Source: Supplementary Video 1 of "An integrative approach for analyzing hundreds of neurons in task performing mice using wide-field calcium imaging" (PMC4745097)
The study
The authors build a wide-field fluorescence microscope with an sCMOS camera and analysis software, and use them to record many neurons in hippocampal area CA1 of awake, head-fixed mice during trace eye-blink conditioning (350 ms tone, 250 ms gap, 100 ms air puff to one eye).

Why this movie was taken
It shows the full imaging window during a single trial, in real time. Adult female C57BL/6 mice received AAV9-Syn-GCaMP6f in CA1 and were imaged through an implanted window with a 10X objective. GCaMP6f is a calcium sensor (grey scale, brighter when calcium rises). Single panel, 1024 × 1024 pixels, about 1.31 µm per pixel (field about 1.34 mm wide), 20 frames per second, about 15 s, beginning 5 s before the tone. Trial labels appear at top left: S = sound, D = delay, P = puff. Which mouse is shown, whether the trial was correct, and the exact image processing are not stated.

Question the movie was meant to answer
Can activity of individual cells be seen across the whole field during a trial, and does it change, where and when, relative to the tone and puff?

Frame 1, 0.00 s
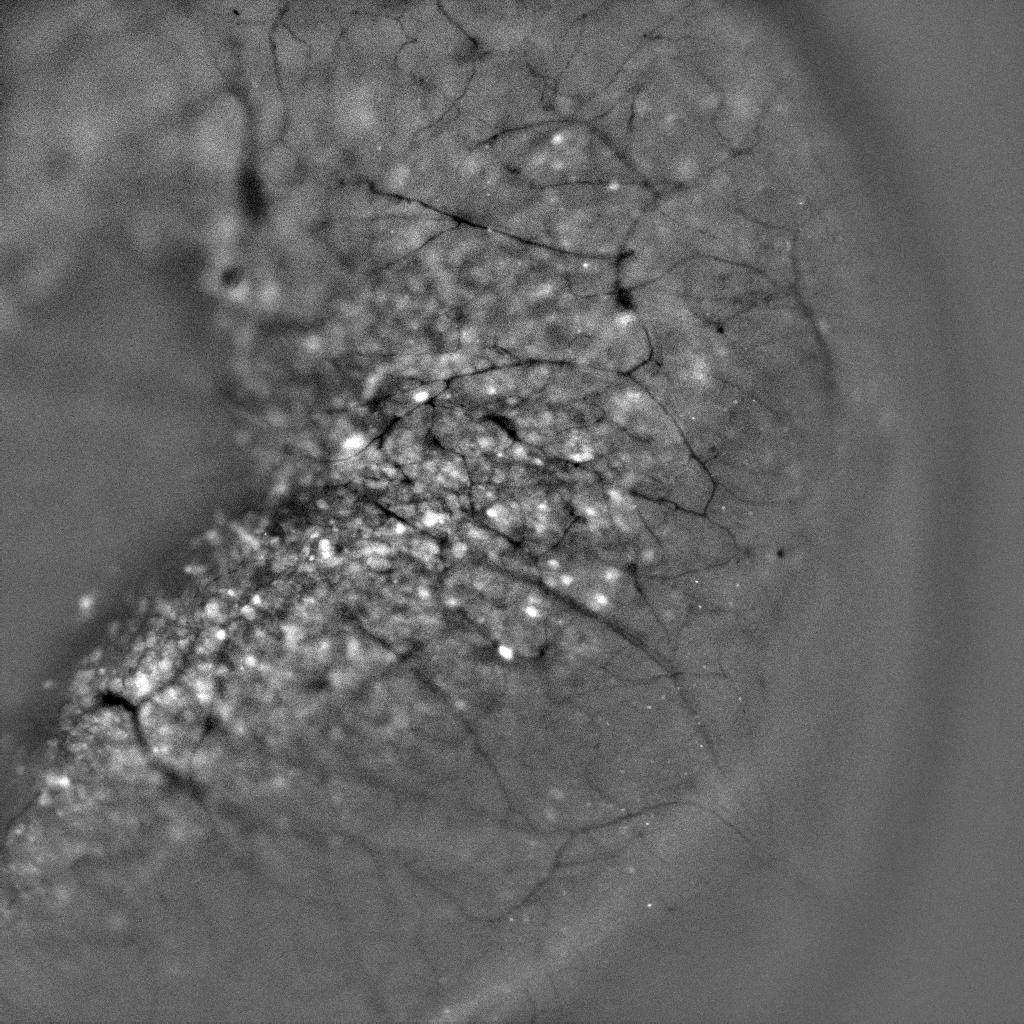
CA1 pyramidal neurons of an awake mouse, mixed with some interneurons, lie beneath the window. The synapsin promoter restricts GCaMP6f to neurons. When a cell fires, voltage-gated channels admit calcium, which binds the sensor and brightens it; in other preparations the signal rises within tens to hundreds of milliseconds and decays over several hundred more, so bursts should stand out better than single spikes. The experiment probes how this network handles a tone and an air puff separated by a silent gap. Lesion studies show that learning across such a gap needs the hippocampus, presumably because something must carry the tone's trace to the puff.

The network is now at its pre-tone baseline, with no trial label showing. Cell-body-sized bright spots crowd a diagonal band and thin out on either side, probably reflecting where virus expression and the focal plane meet the curved cell layer. A few somata far outshine their neighbours: they may be firing spontaneously, or simply hold more sensor or constantly high calcium, which one frame cannot separate. The haze between them probably mixes neuropil with out-of-focus cells. Branching vessels appear dark because they contain no sensor and their haemoglobin absorbs light; they supply the tissue and provide fixed landmarks.

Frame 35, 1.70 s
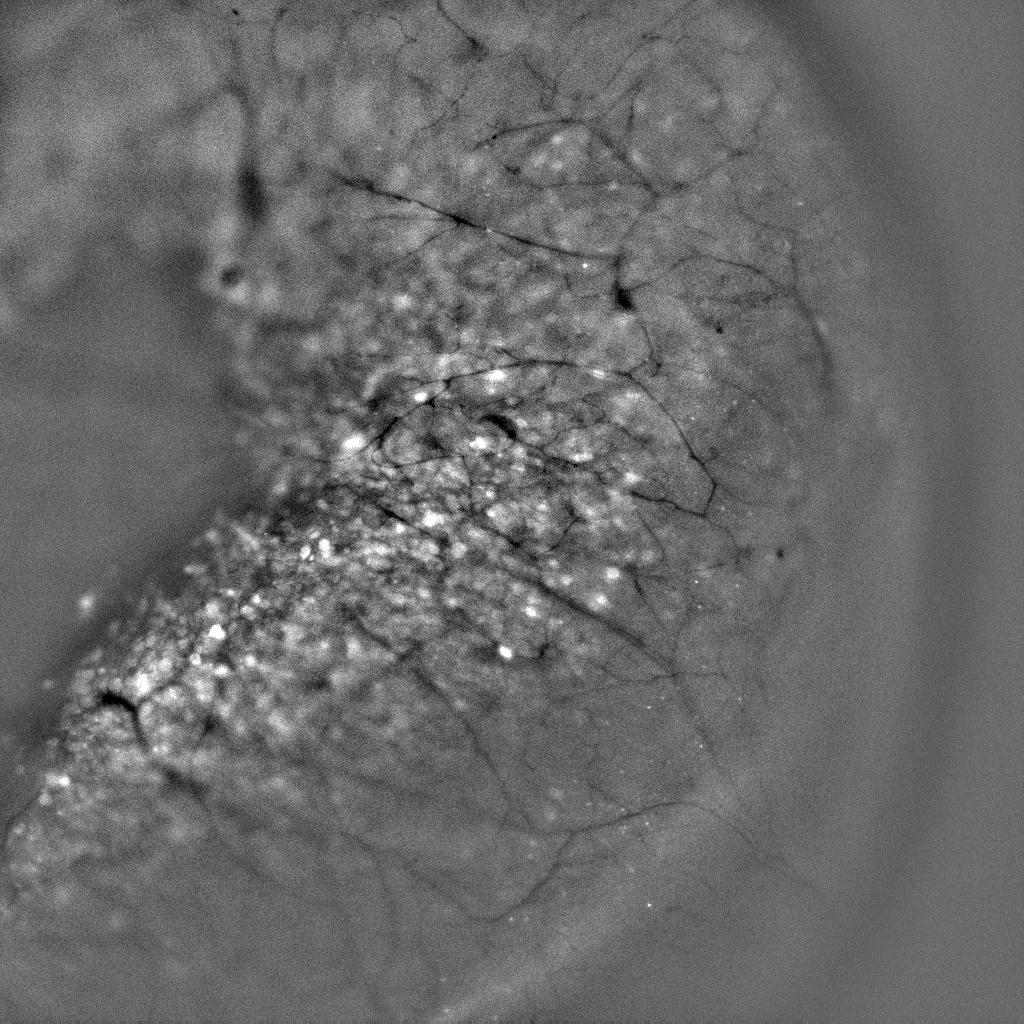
Individual CA1 neurons are firing on their own during the pre-tone baseline, a few at a time and not in unison. Cells beneath and just above the arching vessel lead: one directly beneath it climbs from about 0.7 s, is bright by 0.9 s and stays so at 1.70 s, while two fainter neighbours flash and fade within about a second. A neuron beside the short thick vessel segment follows by 1.20 s and one near the far limb of the arch by about 1.40 s; by 1.65-1.70 s several more light up near the lower end of the dense band. Adjacent somata and the vessels largely hold steady, so tissue movement is an unlikely cause. Each cell probably fired one or a few brief bursts. The staggered onsets fit sparse spontaneous activity, perhaps tied to the mouse's movement or internal state, which this view cannot show.

Some cells near the upper vessels dim, as expected if calcium is being cleared after earlier firing. Several of the brightest somata barely change, but they sit near the display limit, so small rises in their calcium would not show.

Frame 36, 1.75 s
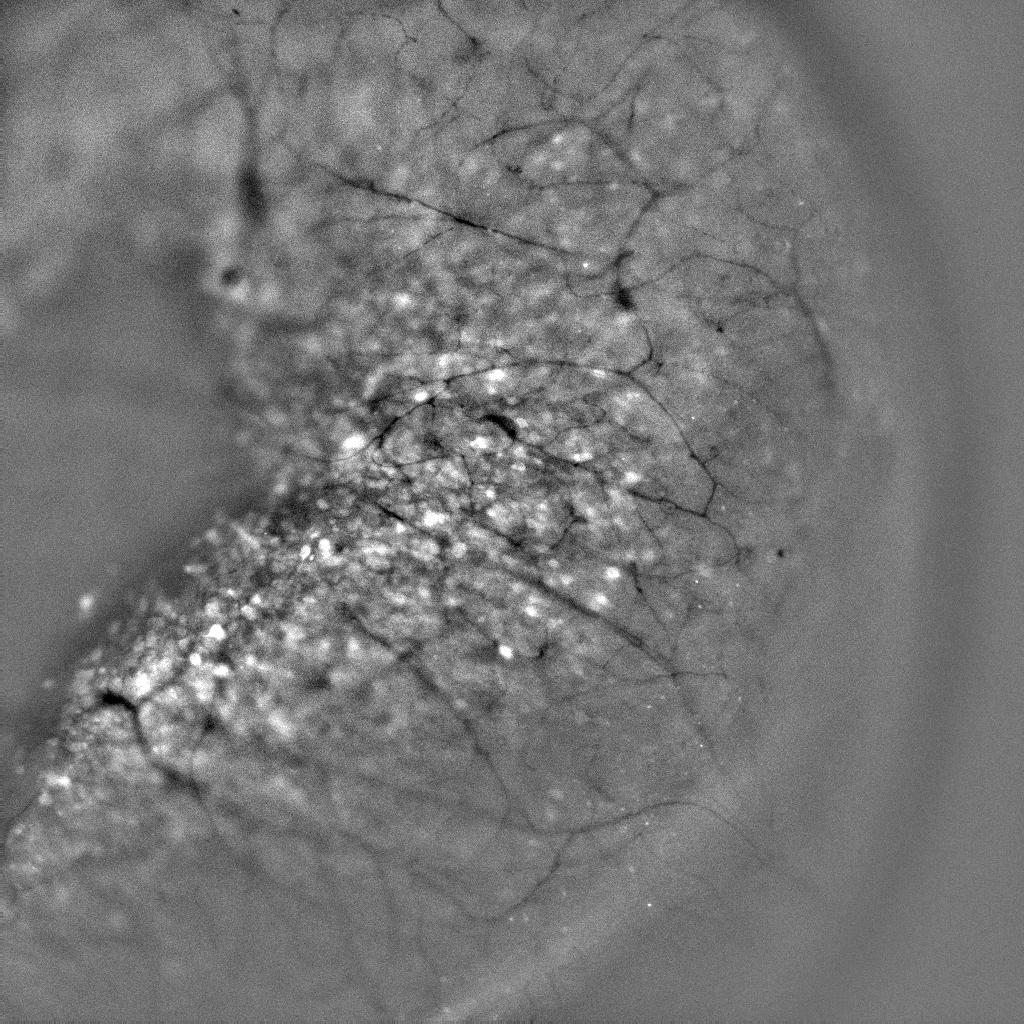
CA1 begins a shared recruitment in this 50 ms step, still at the pre-tone baseline with no trial label showing. Haze and blurred somata brighten together along the lower part of the dense band and just below it, and neurons near the band's lower end that had started by 1.65 s gain further. GCaMP6f can rise only partway in so short a time, so modest gains in many places at once fit the onset of a common excitatory drive reaching somata, dendrites and axons together. The very brightest somata seem unchanged partly because they are near the display limit.

The whole view also lightens evenly, even outside the labelled tissue, so that part is not local calcium. It may be summed fluorescence spread by scattering or display processing, and a brief light change is not excluded, but neither explains the extra gain confined to the band. Vessels below the band darken at the same moment, as expected when brighter tissue surrounds absorbing blood; a slight depth shift may add to it. Growth in separate somata is needed to confirm firing.

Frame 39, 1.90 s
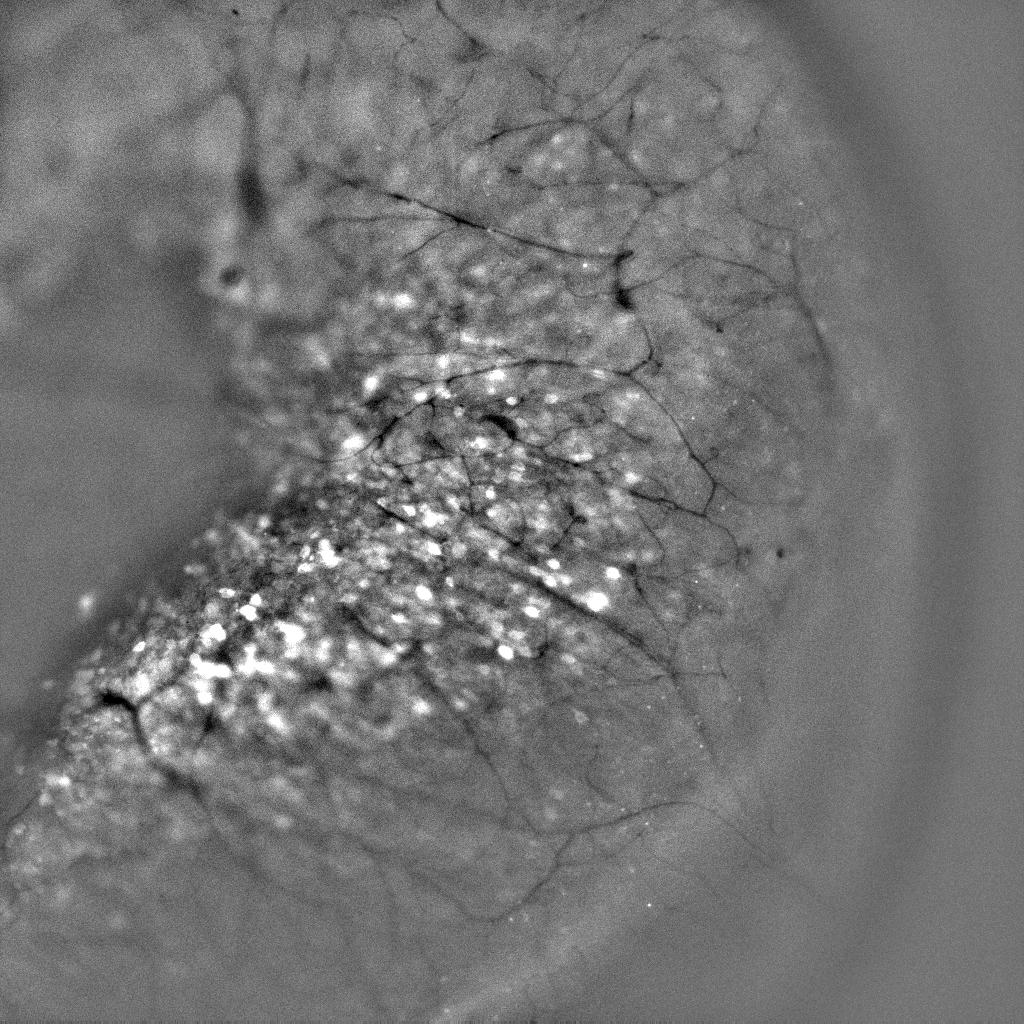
Many CA1 neurons now fire almost together, with no trial label showing, so the tone has not driven this. The recruitment that began as haze at 1.75 s spreads from cells near the forked vessel: the haze along the lower dense band peaks at 1.80 s, and by 1.85 s sharp somata join along the band and up to the arching vessel, most of them brighter still at 1.90 s as the haze starts to fade. The early haze probably reports neuropil and out-of-focus cells, whose thin processes can signal sooner than large somata accumulate calcium.

Recruitment within about 150 ms suggests a shared excitatory drive. In other recordings, CA3 produces such volleys in CA1 during sharp-wave ripples in quiet wakefulness; a movement or arousal signal could also do it. Without field potentials or behaviour, the cause remains a guess, and the sensor's rise blurs the true firing order.

The view as a whole also lightens evenly to 1.80 s and then fades, so uniform brightness is not evidence of firing. It cannot explain many separate somata brightening progressively above their surroundings. Vessel contrast below the band rises and falls with the haze, which fits blood shadowing brighter tissue better than a change of focus.

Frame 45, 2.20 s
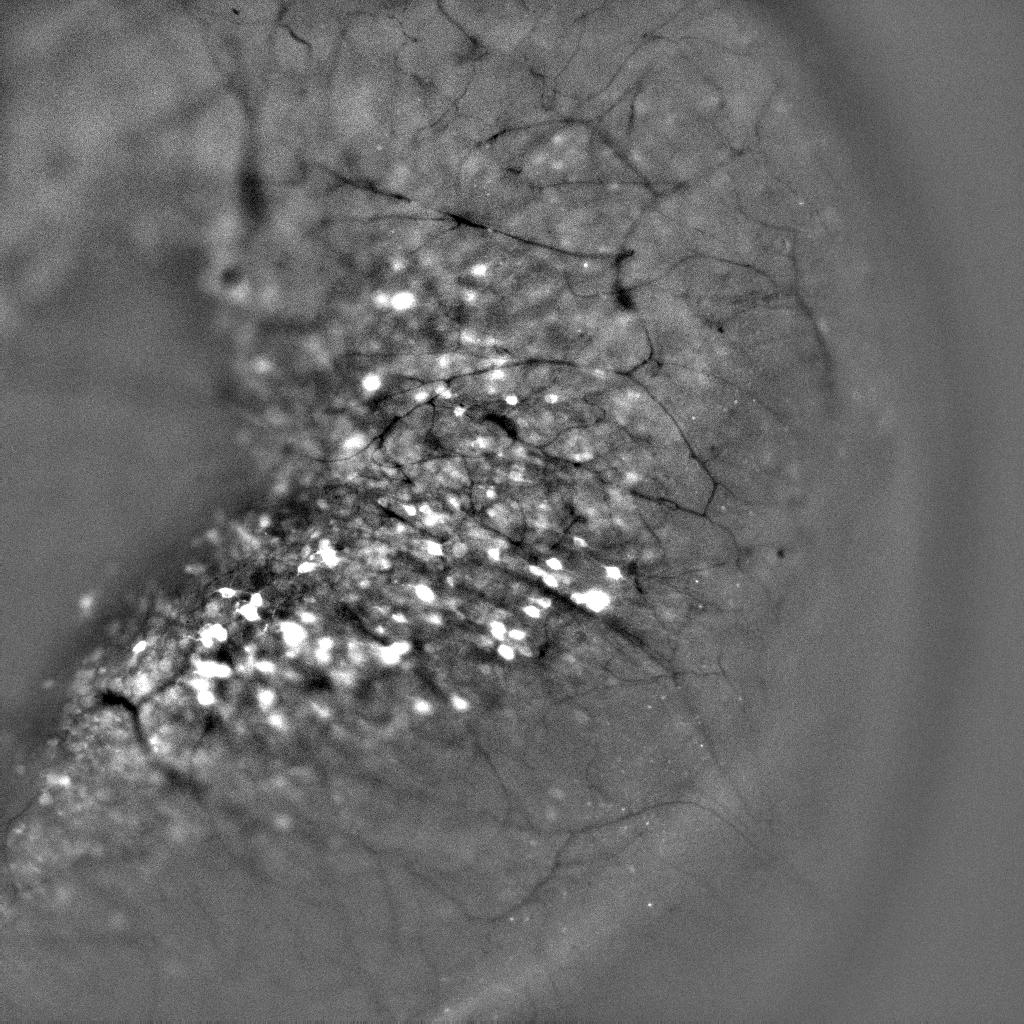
The population event in CA1 narrows from broad recruitment to a strong response in selected neurons, still with no trial label showing. Around the long straight vessel, along the lower edge of the dense band and in a small group above the arching vessel, somata brighten most between about 1.95 and 2.10 s, then roughly level off. Many cells that led the event near the forked vessel hold steady or dim slightly, and the haze between cells weakens.

Probably the shared drive has faded while some neurons fired longer bursts, so their somatic calcium outlasts the brief signal in neuropil and weakly recruited cells. In other work, inhibition dominates over excitation in CA1 during awake ripples (PMC5263253), which could limit how many cells join such a volley and explain the selection. Slow sensor kinetics mean the plateau need not be continued firing.

Vessels below the band lose their extra contrast as the haze fades, so their darkening during the event probably came mostly from brighter tissue around them rather than a depth shift. Background filtering could darken the gaps around bright cells, but does not explain sustained brightening in scattered somata.

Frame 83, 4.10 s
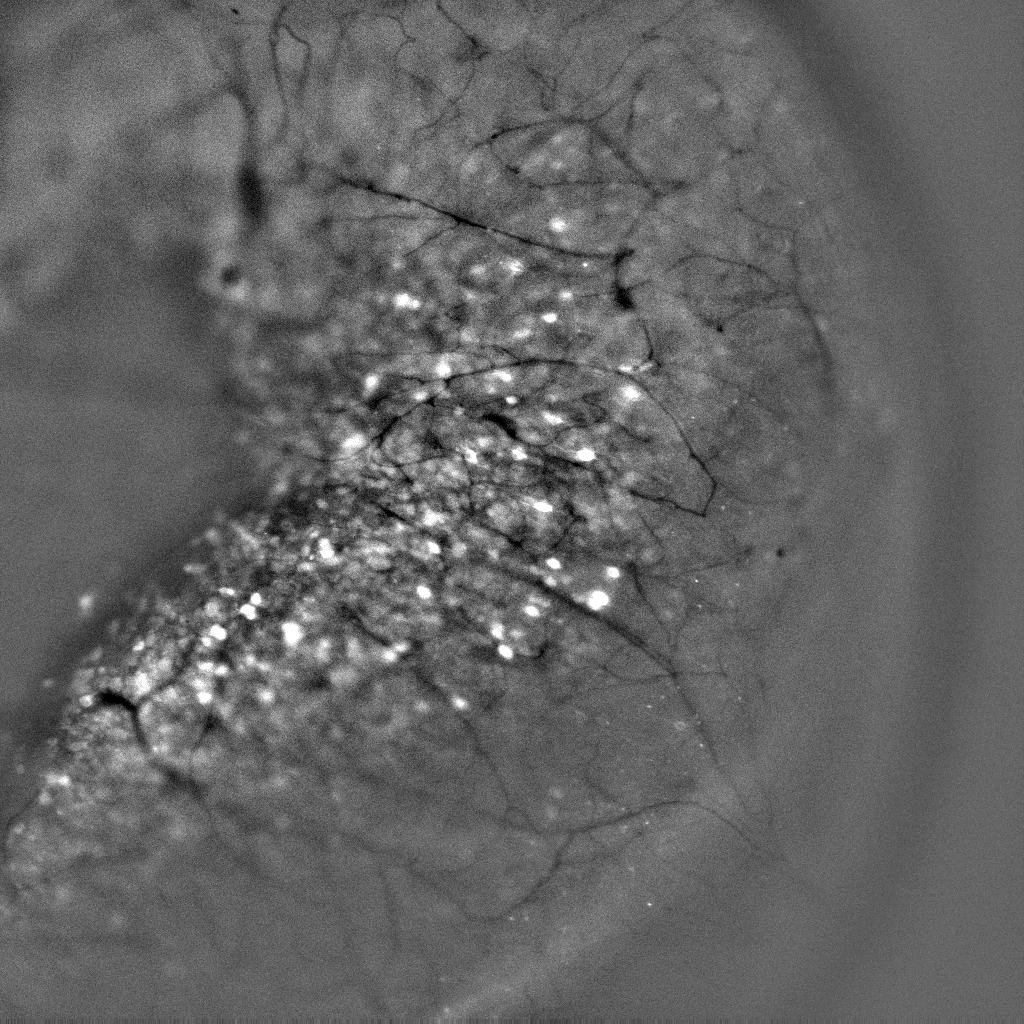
CA1 recovers from the population event, then a different, smaller set of neurons becomes active, still before the tone. From 2.20 to about 3.45 s, somata along the lower edge of the dense band and around the long straight vessel dim gradually, and several merged bright patches separate into single cells. Pumps and exchangers are probably clearing calcium from the cytosol; a decline lasting over a second fits strong bursts or some continued firing better than single spikes. A few somata stay very bright, consistent with high sensor content or sustained calcium.

By 3.80 s, scattered neurons around the arching vessel, and between it and the long vessel above, have brightened sharply, and most remain bright at 4.10 s while the lower cells keep fading. The shared timing suggests another common input reaching a partly different ensemble, though its source is unknown. Some upper vessels also sharpen, so a depth shift may contribute, but it poorly explains isolated somata lighting up beside unchanged neighbours.

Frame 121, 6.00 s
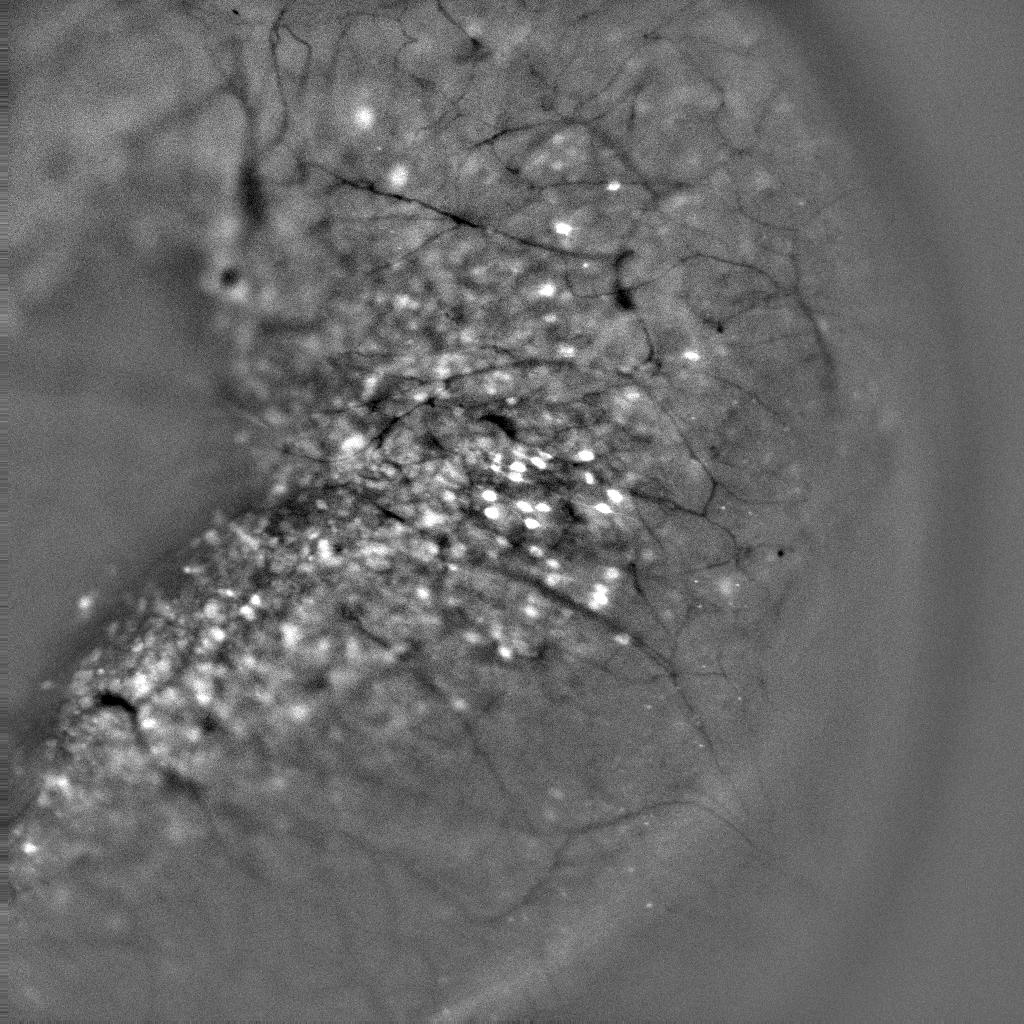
CA1 recruits a new, compact ensemble while the tone is still sounding, after the previous one quiets. From 4.10 to about 5.05 s the neurons around the arching vessel mostly dim as calcium is cleared, although one cell beside the long upper vessel brightens by 4.75 s, before the sound. A cluster of at least 15 somata below the short thick vessel is quiet at 5.05 s, starts to brighten mostly between 5.10 and 5.25 s, and reaches about half its final rise by 5.25 s. Its firing therefore begins about 0.1-0.25 s after tone onset, before the gap and well before the puff; related work reports mean tone-response latencies of about 0.34 s in trained mice, with wide spread (PMC8064758).

The cluster climbs on through the gap, levels off by about 5.70 s and largely persists at 6.00 s. Scattered somata above and beyond the arching vessel join between 5.35 and 5.75 s; delay activity or the puff could explain them. Persistent fluorescence resembles a bridge across the gap, but slow sensor decay could produce it.

Sound or arousal probably drives the cluster, but earlier spontaneous events mean one trial cannot prove tone-evoked firing. The tissue twitches sideways by about 1.5 µm near 5.10 s and the arching vessel blurs around the puff, possibly from a startle or blink. The twitch is over by about 5.20 s, whereas the somata keep brightening.

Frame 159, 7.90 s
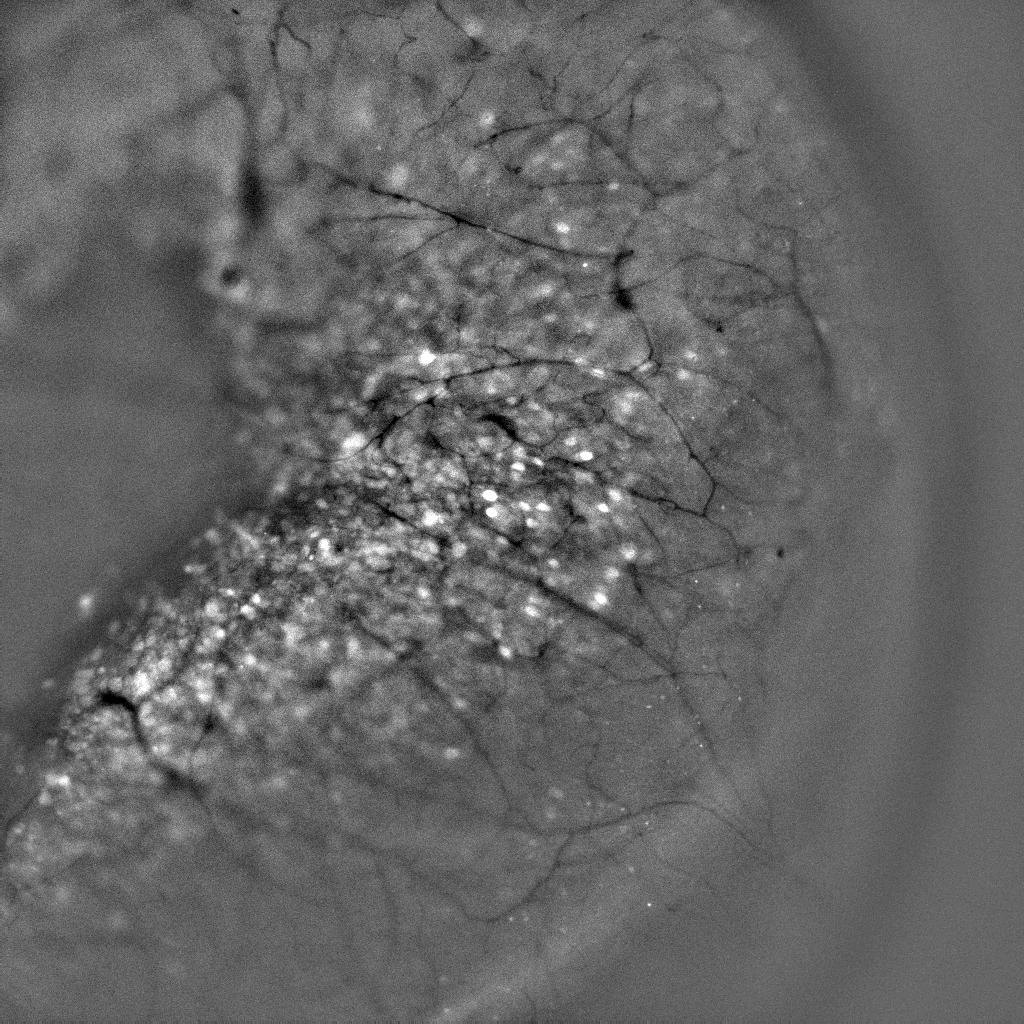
CA1 winds down after the puff as the neurons recruited around the tone mostly clear their calcium, each at its own pace. In the cluster below the short thick vessel, the mean signal roughly halves between 6.00 and 7.90 s; many somata fade gradually and some nearly vanish, while a few remain bright. Scattered cells beyond the arching vessel also dim. A single brief burst should decay faster in GCaMP6f, so the lasting cells probably fired strongly or kept firing, although high sensor content could contribute. Their signal outlasts the puff by about two seconds, so it does not specifically mark the tone-puff gap.

Activity does not stop entirely. A few somata along the lower edge of the band brighten by 6.30 s and fade soon after. From about 7.5 s one cell just above the arching vessel lights up, reaching full brightness by 7.80 s; an isolated cell below the band follows from about 7.7 s, and adjacent cells along the far end of the arching vessel are starting to rise at 7.90 s. This resembles the sparse firing before the tone.

The arching vessel sharpens again, so the tissue probably settles back in depth; this could contribute to dimming, but poorly explains unequal fading among neighbours.

